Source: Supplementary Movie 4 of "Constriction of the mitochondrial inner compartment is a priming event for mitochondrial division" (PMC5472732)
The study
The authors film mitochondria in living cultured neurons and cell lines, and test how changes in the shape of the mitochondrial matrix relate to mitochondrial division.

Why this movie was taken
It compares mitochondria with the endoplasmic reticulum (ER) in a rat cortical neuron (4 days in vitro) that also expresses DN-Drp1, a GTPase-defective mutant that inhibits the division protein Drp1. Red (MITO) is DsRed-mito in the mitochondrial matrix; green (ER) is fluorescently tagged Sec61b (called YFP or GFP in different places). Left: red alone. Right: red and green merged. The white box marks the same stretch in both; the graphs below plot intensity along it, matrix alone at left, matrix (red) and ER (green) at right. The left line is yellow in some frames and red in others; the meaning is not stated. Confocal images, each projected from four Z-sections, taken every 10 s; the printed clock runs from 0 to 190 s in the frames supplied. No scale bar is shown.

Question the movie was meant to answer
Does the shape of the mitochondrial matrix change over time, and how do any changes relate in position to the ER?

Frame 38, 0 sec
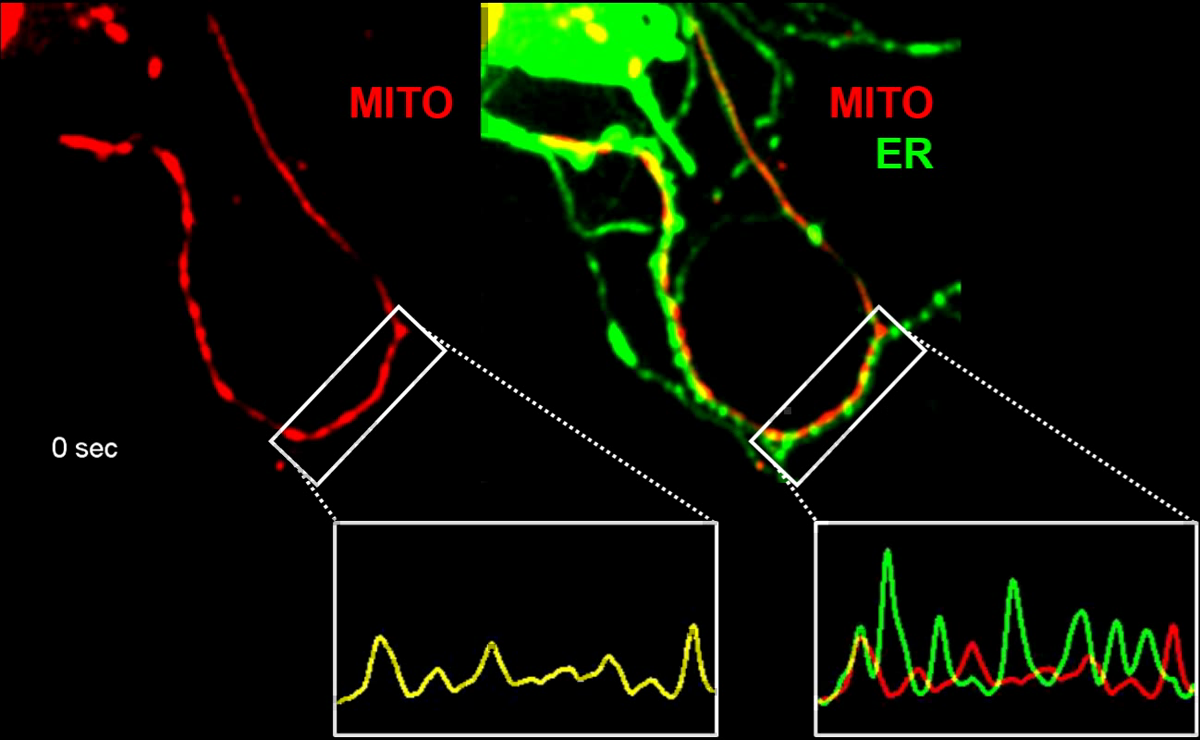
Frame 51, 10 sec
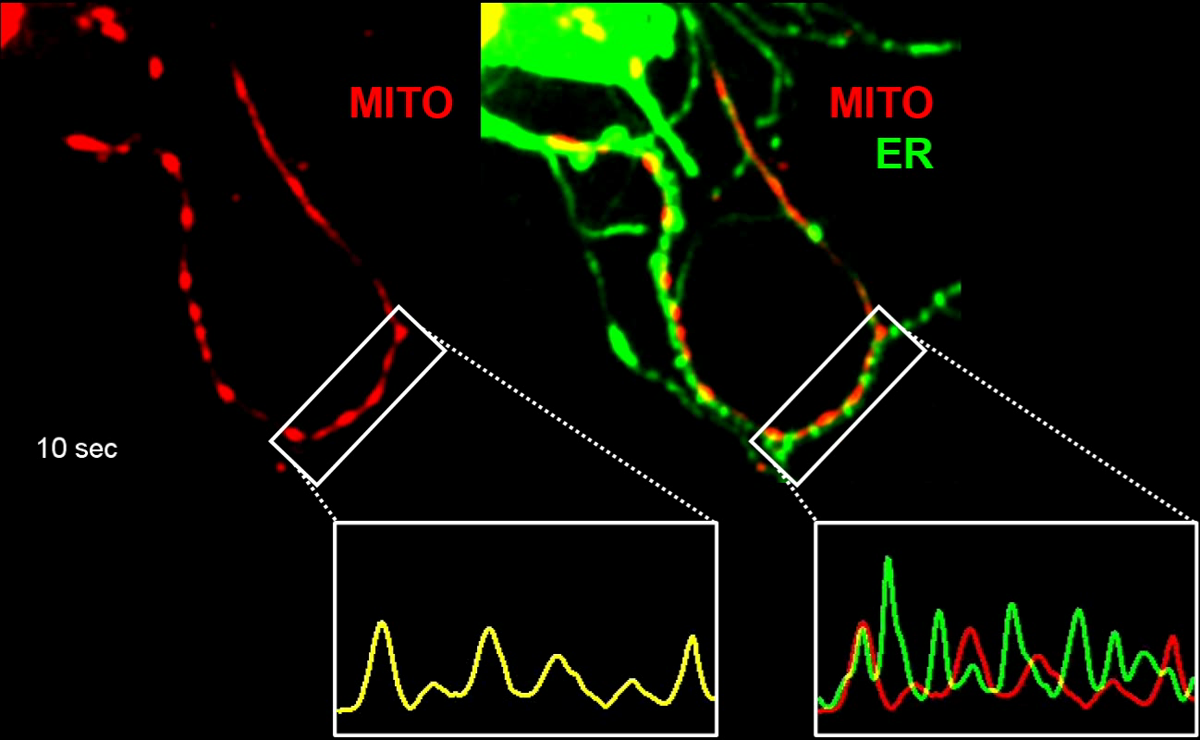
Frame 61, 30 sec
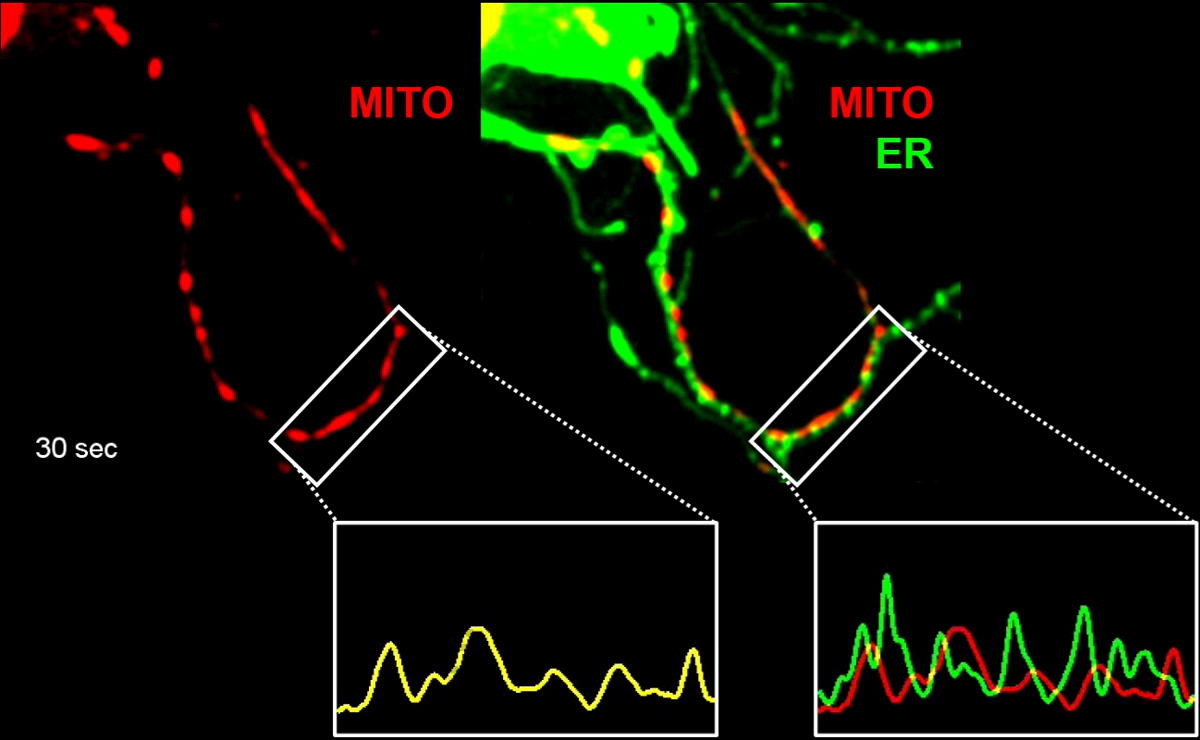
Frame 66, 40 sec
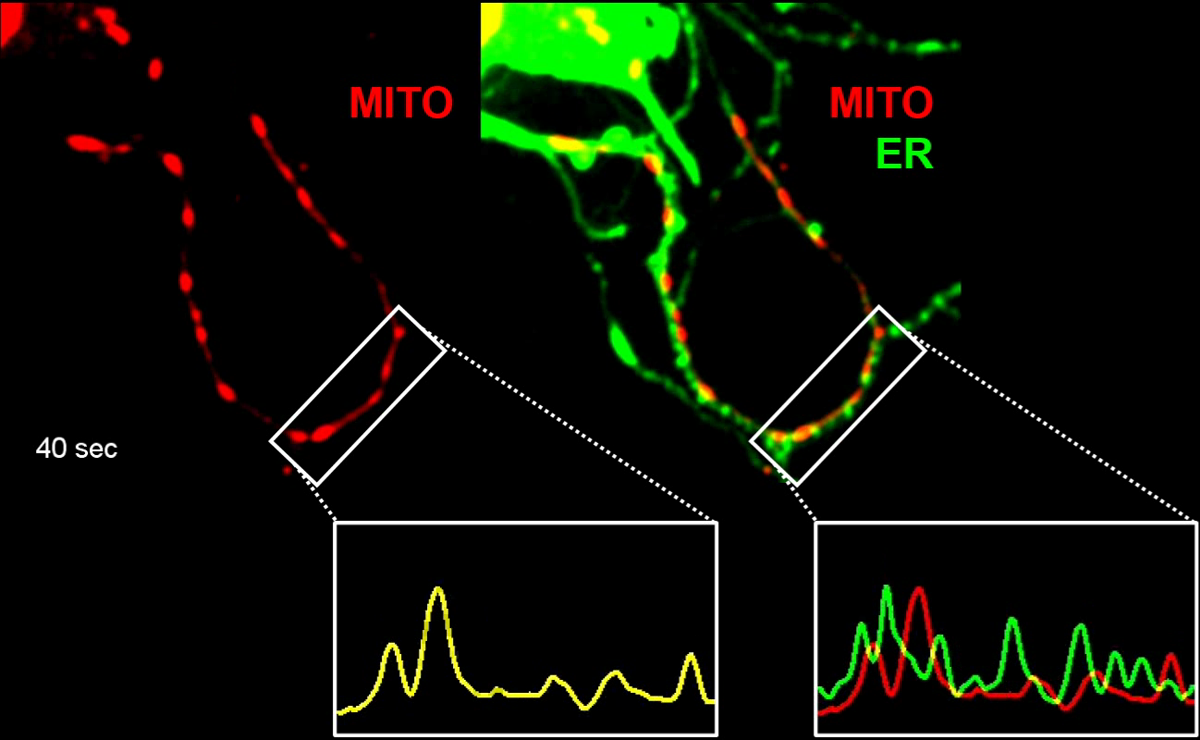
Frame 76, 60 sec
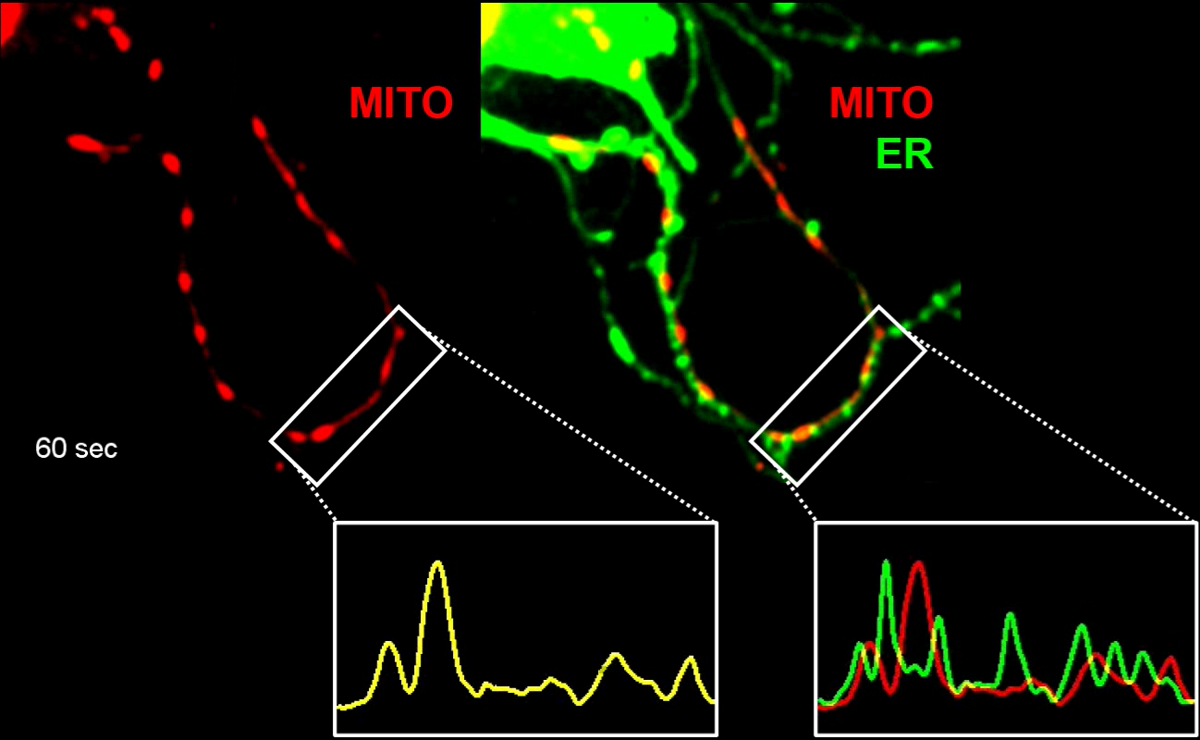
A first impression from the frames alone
Swelling sites recur, are more evenly spaced than the ER peaks, and mostly exist before strong beading. Seen: six swellings at 10, 130 and 160 s occupy nearly the same places, and most already show as low crests at 0 s. By eye on the 130 s graph, the crests are fairly regularly spaced, while the ER peaks are irregular, with close pairs and wide gaps. The pattern survives a nearly smooth thread at 110-120 s. Inference: an internal template (nucleoids, cristae) or a physical pearling wavelength could set the spacing, with ER only biasing it. Even spacing alone does not give the same positions each time, so some fixed mark is probably needed too.

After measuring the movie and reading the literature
Mitochondrial bulges reappear at the same places
In one filmed nerve-cell mitochondrion, bulges keep reappearing at about the same six places, as the source paper already reports for other mitochondria; their even spacing does not hold in the neighbouring stretch, and what fixes the places is not shown.

What cannot be tested comes first: this is one segment in one cell, with no label for mtDNA or cristae and no change made to the ER, so the cause of the sites is open.

Return to the same places is seen. All six sites are found at 14 of 20 times. Crests at 130 s differ from those at 10 s by 3 px on average against 16 px for shifted controls (P = 0.001). The result survives leaving out both end crests, at 8 of 8 times from 120 to 190 s (P = 0.001-0.038), although those times are not independent. Three facts narrow it. The 130 and 160 s crests belong to one faint profile lasting from 110 to 190 s, in the phase the paper calls 'Off', so they are not new beading events. The interior profile as a whole does not recur significantly (r = 0.32, P = 0.19). And content moves: around 30-40 s the third swelling gives way to the second. These are preferred stations, not fixed beads.

Even spacing is local. At the chosen times the matrix is more even than the ER (0.15 against about 0.42). The difference vanishes when only strong crests count (0.40 against 0.41) and reverses in the one other stretch tested (0.44 against 0.25). Beads that merely keep a minimum distance can look this even (P = 0.13).

The ER is the leading candidate mark, but my support for it is modest. Its peaks hold still within 6-14 px throughout, and at 10 s all five matrix valleys lie within 7 px of an ER peak. Yet crests avoid ER peaks beyond chance at only 3 to 7 of 20 times, depending on threshold, and upstream not at all. Upstream sites recur nonetheless, which leaves room for nucleoids, cristae or neurite shape. In the paper's Fig. 3h the brightest Twinkle peak lies at a bulge.

Other movies add little: site reuse appears in Movie 1 of three opened, and there the profile before the first episode correlates as well as the episode does.

The source paper already states spatially conserved sites and infers structural foci, marks conserved bulging sites in Figs 1b and 2c, and shows this segment in Fig. 3c,d and its cell in Supplementary Fig. 5a. What is left is a chance test of recurrence and the local nature of the evenness. Interest is low. A deciding test would label mtDNA and ER together over several beading episodes.

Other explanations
1. Internal marks (nucleoids, cristae), ER incidental: about 30%. For: upstream sites recur without ER avoidance; in Fig. 3h the brightest Twinkle-GFP peak lies at a bulge. Against: in the DN-Drp1 example of Fig. 3g,h not every bulge has a strong Twinkle spot; nothing internal is labelled in this movie.
2. Pearling wavelength as main cause of the sites: about 8%. For: near-even spacing in the box, roughly 1.7-2 micrometres by my rough scaling. Against: upstream CV 0.44, Movie 3 CV 0.19-0.36, threshold dependence. It could drive beading without choosing the sites.
3. Fixed neurite shape, crowding in a thin process, or optics: about 17%. For: the sixth crest is a fixed bright spot at the right end; the 110-190 s profile is faint and steady; a minimum spacing can give the evenness (P = 0.13). Against optics: swelling contrast changes greatly and signal moves between sites.

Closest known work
PMC5472732 (source; opened) is the nearest: conserved sites, ER association, Twinkle nearby. Left as new: only a chance test of recurrence on this segment and the finding that evenness is local.
PMC13627768 (review; passages opened): describes Landoni et al. 2026, reversible pearling with a wavelength near 1 micrometre tied to nucleoid spacing, which is the reader's ruler idea. Landoni itself not found and not opened. Differs: spacing here is nearer 2 micrometres (rough) and not generally even.
PMC11853634 (passages opened): pearl-necklace mitochondria from red-dye phototoxicity; concerns the trigger, not the sites.
PMC8610998 (abstract only): semi-regular nucleoid spacing. PMC9725753 (abstract only): ER-associated constriction nodes.

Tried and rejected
ER avoidance at all 20 times: passes at 7, 4 or 3 depending on threshold, so no general claim. ER avoidance upstream: negative. Pointwise matrix-ER correlation: weak, no time below P = 0.04. One crest per ER gap as a test: not rare by chance. Interior profile recurrence: P = 0.19. Box trace P2 clips the right-end crest and crosses the drawn box, so box positions rest on the printed graphs; P1 is used for the upstream test; P3 drifts and was not scored. Movie 1 correlation is not specific to episodes. Movies 2 and 3 not scored for recurrence. No correction was made for the number of tests.

